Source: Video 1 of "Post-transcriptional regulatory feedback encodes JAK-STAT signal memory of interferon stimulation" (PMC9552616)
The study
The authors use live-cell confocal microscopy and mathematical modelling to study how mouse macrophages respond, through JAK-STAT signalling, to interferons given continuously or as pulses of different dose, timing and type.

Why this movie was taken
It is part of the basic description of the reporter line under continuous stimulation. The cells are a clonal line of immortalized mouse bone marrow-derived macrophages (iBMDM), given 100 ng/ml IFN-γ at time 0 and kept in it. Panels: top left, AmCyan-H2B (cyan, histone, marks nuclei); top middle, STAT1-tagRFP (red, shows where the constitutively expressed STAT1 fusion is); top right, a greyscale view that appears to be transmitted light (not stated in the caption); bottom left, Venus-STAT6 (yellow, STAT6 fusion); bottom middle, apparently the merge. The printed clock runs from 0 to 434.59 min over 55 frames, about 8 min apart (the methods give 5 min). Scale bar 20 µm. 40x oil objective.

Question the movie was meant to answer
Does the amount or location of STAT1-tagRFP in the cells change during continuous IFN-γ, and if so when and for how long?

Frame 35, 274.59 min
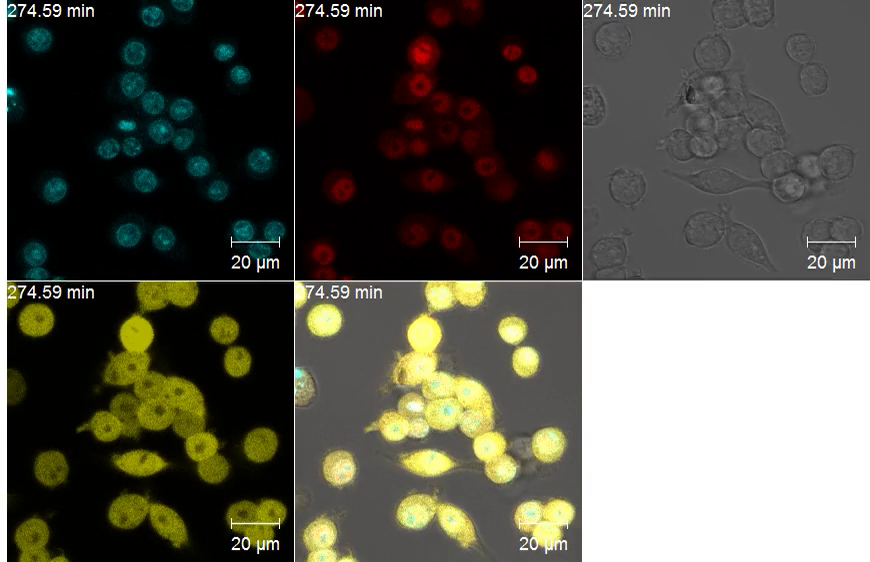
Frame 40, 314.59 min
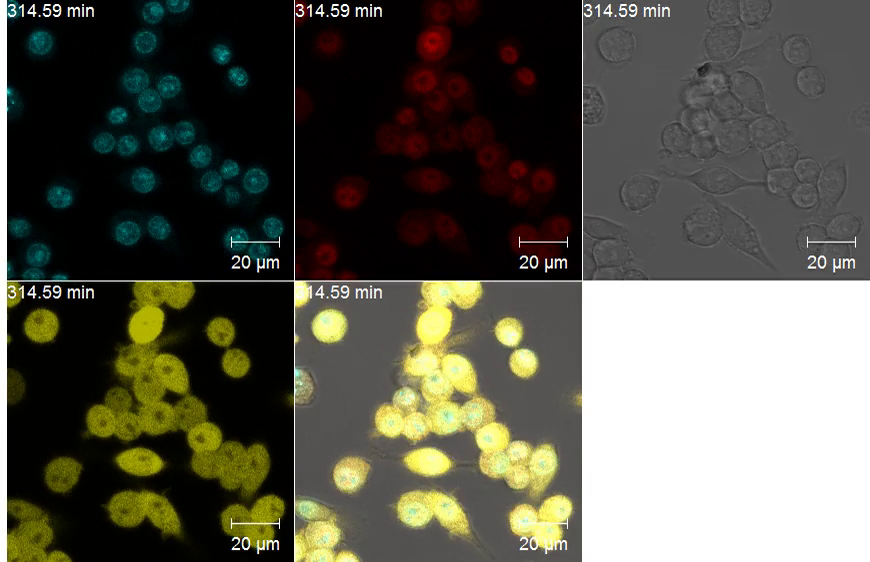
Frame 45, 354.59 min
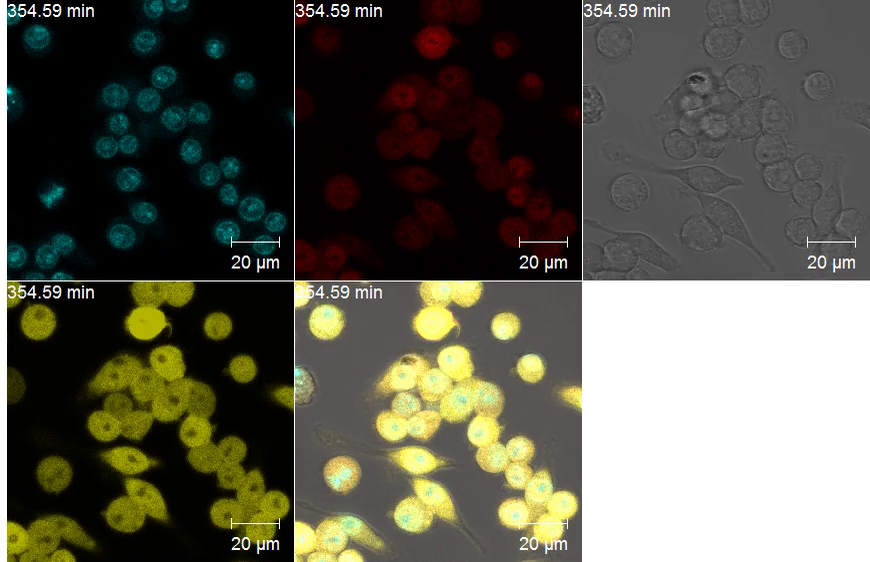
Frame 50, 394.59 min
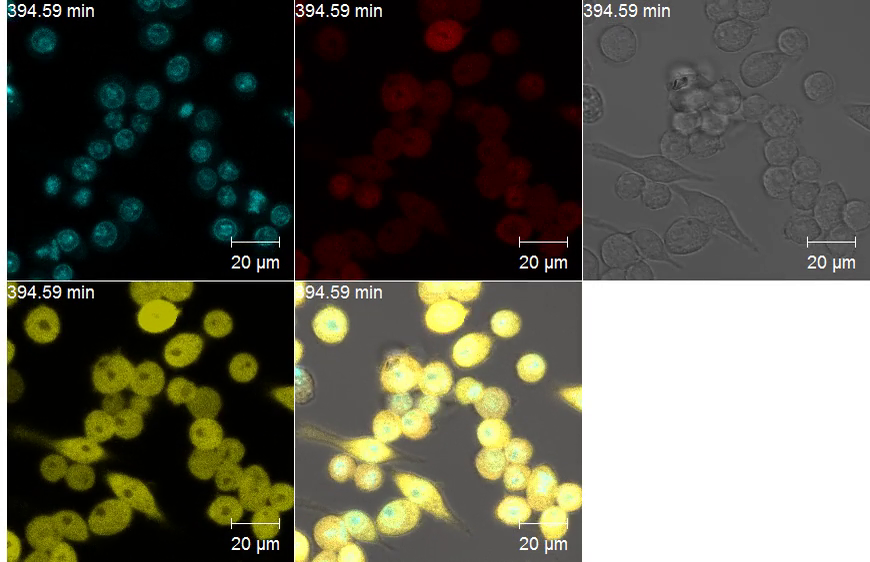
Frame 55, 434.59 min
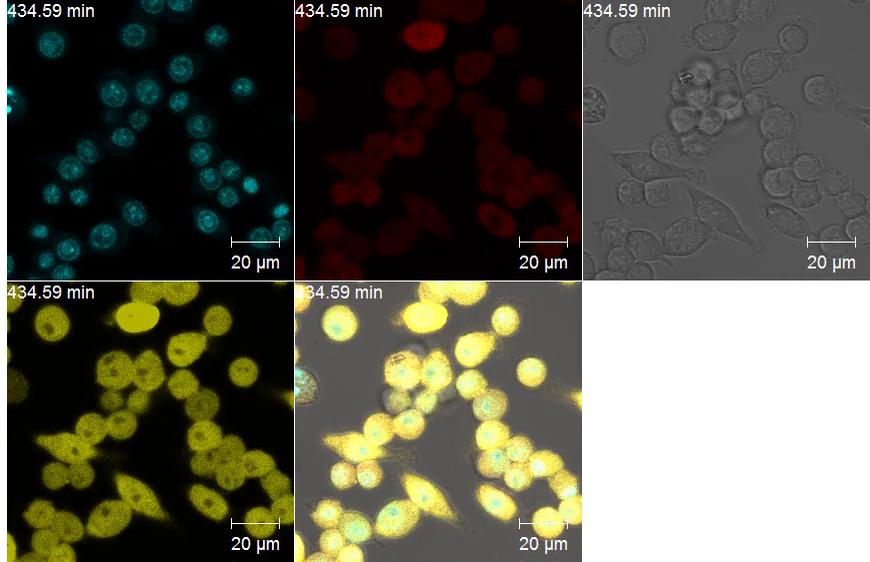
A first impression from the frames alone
Recently divided cells carry more nuclear STAT1 than undivided neighbours during the decline, as if division partly resets attenuation. Seen: when undivided cells have drifted towards an even STAT1 distribution, new daughters at 370.6, 418.6 and 426.6 min concentrate STAT1 at about 2-2.4 times cytoplasm. The isolated cell's daughters, born near 218 min, keep an excess to the end, and small lower-chain cells (lineage uncertain) stay positive at 354.6 min. Venus-STAT6 does not follow. Established: transcription is largely silenced in mitosis, and SOCS1 is short-lived and transcriptionally induced. Inference: division may lower feedback or expose STAT1 to active JAK or away from nuclear phosphatase, giving offspring a renewed response. A compact new nucleus with fast import, and rounded-cell optics, are simpler rivals.

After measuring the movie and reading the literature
Newborn nuclei briefly concentrate STAT1, no lasting reset
In five of six dividing macrophage families the small new nuclei briefly held more concentrated STAT1 than their mother's level predicted, but by the end of the movie they had returned to the range expected without division, and the cause was not tested.

First, what could not be tested: there is no inert import reporter, phospho-STAT1 stain, inhibitor or 3D volume, and no usable division before the response. The movie shows what STAT1 does after division, not why.

Under IFN-γ, STAT1 fills the nucleus and then slowly leaves. When a cell divides during this decline, STAT1 disperses and, by the next frame, fills both compact new nuclei. In the cell left of the spindle cell the nuclear/cytoplasmic ratio goes from 1.2 to 2.3-2.6, while undivided cells sit near 1.4. Venus-STAT6 does not follow. Measured against the mother and against how undivided cells fluctuate, 5 of 6 families overshoot beyond every undivided cell; the sixth does not. The first reader's observation is therefore largely real.

It is less than it looked. Three late mothers were already 1.2-1.5 times their neighbours. By the last frames all 10 measurable daughters were within the undivided spread around the mother's level, although only 7 were followed for more than about 40 minutes. An undivided cell ends higher than the isolated cell's daughters, and one daughter is at the undivided level. In the 3 daughters where early decay could be fitted it was faster than in undivided cells, not slower. So a lasting reset is not supported: 0 of 6 families.

What makes the transient? The new nuclei are small, and in the best isolated family the nuclear share of total STAT1 does not rise above the mother's (0.70 before, 0.54-0.65 after). That favours quick import into a small volume, then dilution. But evidence goes the other way too. Whether the two daughters together hold more nuclear STAT1 than projected depends on assumed nuclear shape: in the best family 0.76-0.93 for round nuclei, 1.12-1.29 for flat ones; the two early families exceed projection at some frames either way and stay raised for 100 minutes or more. One of those mothers was defocused and the other lineage has a gap. The family without overshoot also had small nuclei. A brief real rise in active STAT1 remains possible (about 20%).

The source paper's figures of continuous IFN-γ (1, 6B, S1B) plot or model nuclear STAT1 without separating divided cells. It reports that new transcription does not cause desensitization, although actinomycin D leaves STAT1 higher. Mitotic exit and re-entry is published for YAP. What remains is a STAT1 example in one field: real, brief, and of modest interest.

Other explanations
1. Brief real rise in active nuclear STAT1: shelter from nuclear phosphatase, or renewed phosphorylation, during mitosis. About 20%. For: 5 of 6 families overshoot; pool above projection under the flat-nucleus assumption in 3 of 5 families, and in 2 of 5 at some frames under area^1.5. Against: nuclear share in family 23 does not rise; family 27. Untested without phospho-STAT1.

2. Lasting partial reset of attenuation through lost feedback: about 10%. For: actinomycin D leaves nuclear STAT1 higher, so mitotic silencing could matter; 11 of 12 daughters end above the median. Against: 0 of 6 families keep an excess over their mother beyond the undivided spread; decay not slower in 3 of 3 fitted daughters; the authors find new transcription not to cause desensitization.

3. Optics, crowding or focus alone: about 10%. For: isolated cells give higher ring ratios, including undivided 13; focus spoils mothers 12 and 8. Against: Venus-STAT6 does not follow; family 23 is clear by eye.

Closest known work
PMC7486942 (passages opened), the nearest: YAP leaves chromosomes in mitosis and re-enters daughter nuclei, a 'localization-reset' with about 2 h of target transcription. Same: dispersal and fast re-entry aligned to cytokinesis. Differs: YAP in epithelial cells, transcription measured, no cytokine attenuation.

PMC2737149 (passages opened): exclusion of NFAT5 from mitotic chromatin resets its distribution towards cytoplasm; opposite direction.

PMC8767199 and PMC10250243 (not opened; abstracts): YAP mitotic reset in embryos; HSF1/2 in mitosis.

PMC7296103 and PMC3220678 (not opened): live STAT1 imaging.

Left as new: the transient overshoot for STAT1 during the IFN-γ decline, in 5 of 6 families of one field. Searches with STAT1 and mitosis or cell cycle found no report; absence from these searches is weak evidence.

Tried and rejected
- Daughters against neighbours only: confounded by the mother's level and by isolation; replaced by mother-normalised values with an undivided null.
- My earlier claim that the summed nuclear pool never exceeds the mother's: withdrawn, as it reverses with flat nuclei in family 23 and fails at some frames in 12 and 19 under either assumption.
- Family 8 left out of the mother-normalised test: mother dim and defocused. Its daughters do look positive (93: 2.8-3.0 at frames 34-38; 95 later falls to undivided level).
- Negative control division before the response: none usable.
- Clock: STAT1 entry starts at about 105 min here, whereas Fig 1B peaks near 70 min, so the printed time may not be time since interferon.

